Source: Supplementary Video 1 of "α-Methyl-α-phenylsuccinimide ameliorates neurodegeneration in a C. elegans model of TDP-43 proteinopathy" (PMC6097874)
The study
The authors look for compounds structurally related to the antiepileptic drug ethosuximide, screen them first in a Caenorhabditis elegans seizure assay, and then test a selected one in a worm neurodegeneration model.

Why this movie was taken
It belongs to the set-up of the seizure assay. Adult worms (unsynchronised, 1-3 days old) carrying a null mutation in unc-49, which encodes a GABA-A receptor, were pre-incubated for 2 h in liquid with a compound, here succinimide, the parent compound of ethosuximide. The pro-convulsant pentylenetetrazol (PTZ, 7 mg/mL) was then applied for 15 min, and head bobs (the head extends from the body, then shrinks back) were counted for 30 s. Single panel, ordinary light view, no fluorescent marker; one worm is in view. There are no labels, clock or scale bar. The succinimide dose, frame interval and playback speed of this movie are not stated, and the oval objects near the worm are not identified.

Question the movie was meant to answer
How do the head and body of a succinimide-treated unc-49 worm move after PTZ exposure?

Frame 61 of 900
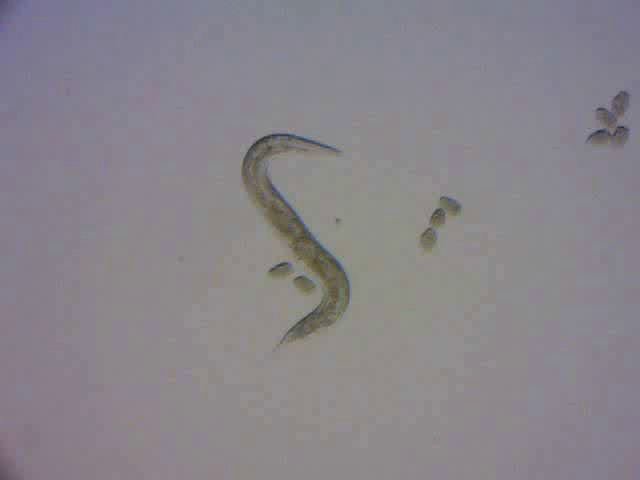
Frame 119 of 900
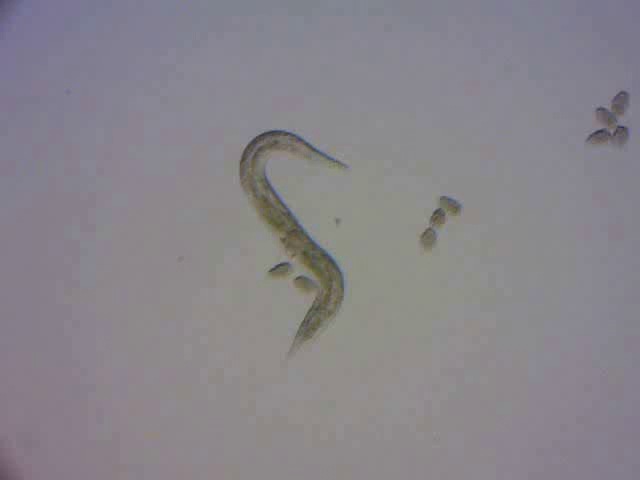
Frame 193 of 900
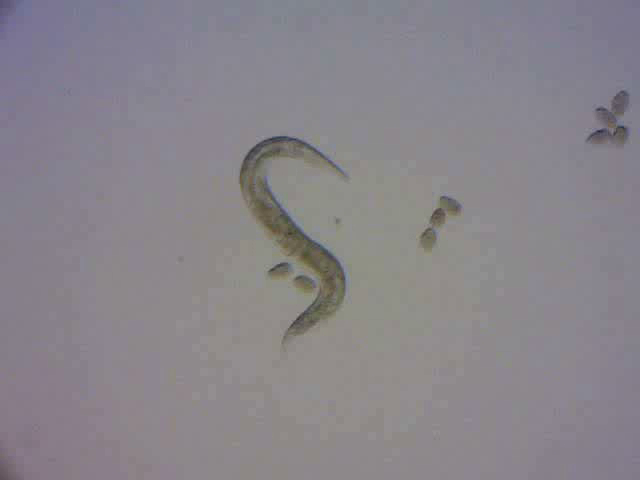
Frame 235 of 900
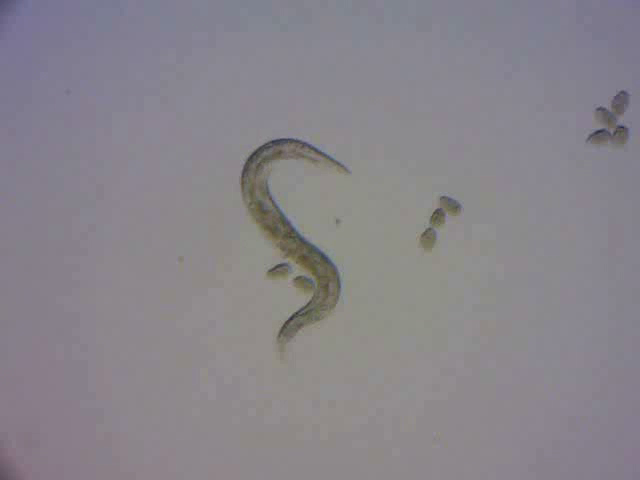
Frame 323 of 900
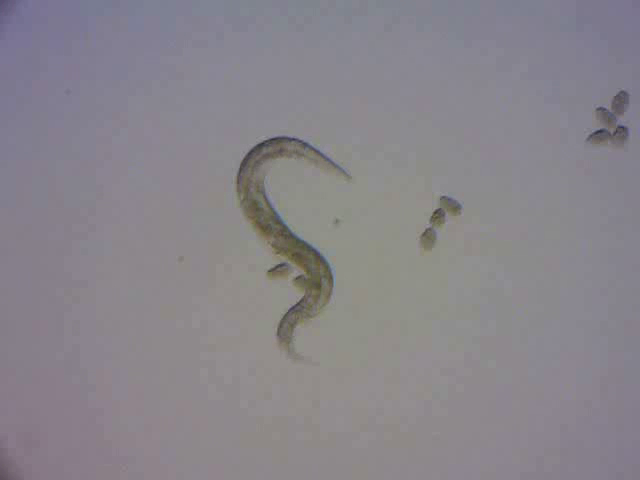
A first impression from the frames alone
Active bending appears to switch from the rear to the front. The tail starts hooked toward the egg-facing side and swings to the opposite hook between about frames 61 and 514, moving by roughly two body widths while the front keeps its inward hook. From about frame 531 to 799 the front unbends and reverses while the tail changes little. The posterior is therefore not simply paralysed: it can reshape slowly, then becomes quiet as the front becomes active. This could be alternating activity of the two ends, progressive posterior paralysis during PTZ exposure, or chance in one worm.

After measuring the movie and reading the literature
Convulsing worm bends tail first, then head
In one convulsing worm the tail end slowly flips from one side to the other, and about seven seconds later (at an assumed 30 frames per second) the head end starts a slow bending wave that slows sharply at mid-body, but the two ends do not cleanly take turns.

The claim that bending switches from the rear to the front does not survive its best test. This worm lacks the GABA-A receptor UNC-49 and was exposed to the convulsant PTZ after succinimide. I mapped curvature along the midline in every decoded frame, then repeated it on the body edge that the eggs never touch, matched to the midline. On the midline, front and rear activity look opposed (r = -0.56). On the edge, the opposition nearly vanishes (r about -0.1 at three thresholds), and the rear bend unwinds by about 30 degrees while the front reverses.

Two events do hold up by both methods, one of each in this one worm. In frames 193-325 the last part of the tail flips by 76-81 degrees while the slow neck bend changes by 8 degrees or less. From about frame 529 to 799 the front unbends and reverses by more than 150 degrees. Between them, mid-body reshaping carries the tail tip. The front is never truly quiet: head bobs run through all seven time windows at about 1.9 per second, if the clip plays at 30 frames per second. That fits the roughly 52 seizures per 30 s plotted for succinimide in Fig. S1.

The front event is a travelling bend. It enters at the head, reaches 41% of body length by frame 761, then slows sharply, reaching 46% at frame 881. The region at 50-65% does not respond. At 70-80% the body keeps one bend direction all clip, although the bend weakens a great deal. In the ethosuximide worm the same sites reverse 4-8 times. The wave was still growing at 35-50% when the clip ended, so slow and stopped cannot be separated.

The likeliest reading is ordinary for this assay: slow bends that spread poorly, in a rear that is weak but not wholly paralysed, under continuing head bobs. The same assay has been described as head bobs with a paralysed posterior, and unc-49 worms bend slowly and hold postures without PTZ. Whether PTZ is the cause is untested, since no worm without PTZ was filmed. Whether the tail flip is muscle activity, an aborted backward wave or elastic relaxation is also untested.

The source paper scores only head bobs. What remains is small: in one worm, the posterior was not completely still. Filming many worms before and during PTZ would show whether tail flips recur and whether PTZ is needed.

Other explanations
1. True alternation of the two ends under shared control: about 4%. For: midline r -0.56. Against: edge r -0.09 to -0.12; midline p 0.01-0.32 by circular shift and 0.04-0.33 by time reversal over 12 settings; one exchange only; rear reshapes during 661-799 by the edge.

2. Progressive posterior paralysis during the clip: about 4%. For: the midline rear rate falls 0.97, 0.52, 0.36, 0.19, and progressive paralysis on longer PTZ exposure is published. Against: the edge rear rate does not fall steadily (9.5, 1.5, 2.5, 5.4, 4.5 deg/s), and the tail end changes +26 deg in the last window by both methods, although its pale tip is then partly lost.

3. Aborted backward wave from the tail, then a forward wave: about 10%. For: the tail boundary moves headward, 91% to 82%, in frames 141-301, and the rear bend centroid moves from 76% to 72%. Against: it travels only about 9% of body length.

4. Passive dragging of the tail by mid-body: about 4% for the flip in 193-325, where the relative angle within 80-92% changes and 50% moves 8 px net against 22 px at 88%. Likely for much of the tip travel in 325-517.

5. Artefact or body roll: about 4%. Drift and eggs are excluded; roll cannot be fully excluded from one view.

About 4% is left for causes not listed.

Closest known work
Nearest: PMC6200019 (opened at passages), same assay. Same: unc-49, 7 mg/mL PTZ, 15 min, head bobs, paralysed posterior, more coordinated movement with ethosuximide. Differs: the posterior is called paralysed; no residual tail flip or curvature map in the passages read. What is left as new is only that, in 1 worm, the posterior was not fully still.

PMC7986531 (opened at passages): unc-49 worms without PTZ undulate slowly and can hold one posture for a period after touch. Same: slow, held bends. Differs: no PTZ, no tail-then-head order. It means the slow bending may not need PTZ.

PMC5780042 (opened at passages): head and tail undulate independently after local inhibition, lesion or in uneven fluid. Differs: fast tail rhythm, no PTZ.

PMC5780044 (opened at passages): stalled bends and uncoupled slow tail-led bending after neuron ablation. Differs: ablation, not GABA-receptor loss.

PMC7930185 (opened at passages): acr-2(gf) worms convulse independently in front and rear after a nerve cord cut. Differs: mutant, lesion, fast convulsions.

PMC7443342 (opened at passages): spr-4 worms bob in front with paralysed posterior on PTZ.

PMC11296113 (opened at passages): counts convulsions in unc-49 alleles; no posture data in the passages read.

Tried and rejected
Repeated frames and stage motion (two egg clusters at 0.07 px in the bob band) were rejected; that script then crashed, and the ethosuximide movie has no usable static object in the later search, so its drift was not measured. My first egg-free edge used edge length as position, which shifts body position when the front bend reverses; it was replaced by an edge matched to the midline. The correction kept the tail flip and front reversal but removed most of the anticorrelation, so my earlier statement that the rear changes little during 661-799 is withdrawn, as is the statement that it is nearly stuck. Front quiet in the tail phase: rejected, bobs persist. Whole-body wave in this worm: 30-to-75% best r -0.06 against 0.54 in the ethosuximide worm. The 20-to-90% match (r 0.78 at 282 frames) was treated as chance between two one-step traces. Five searches found no report of this order under PTZ; Williams 2004 was not opened.

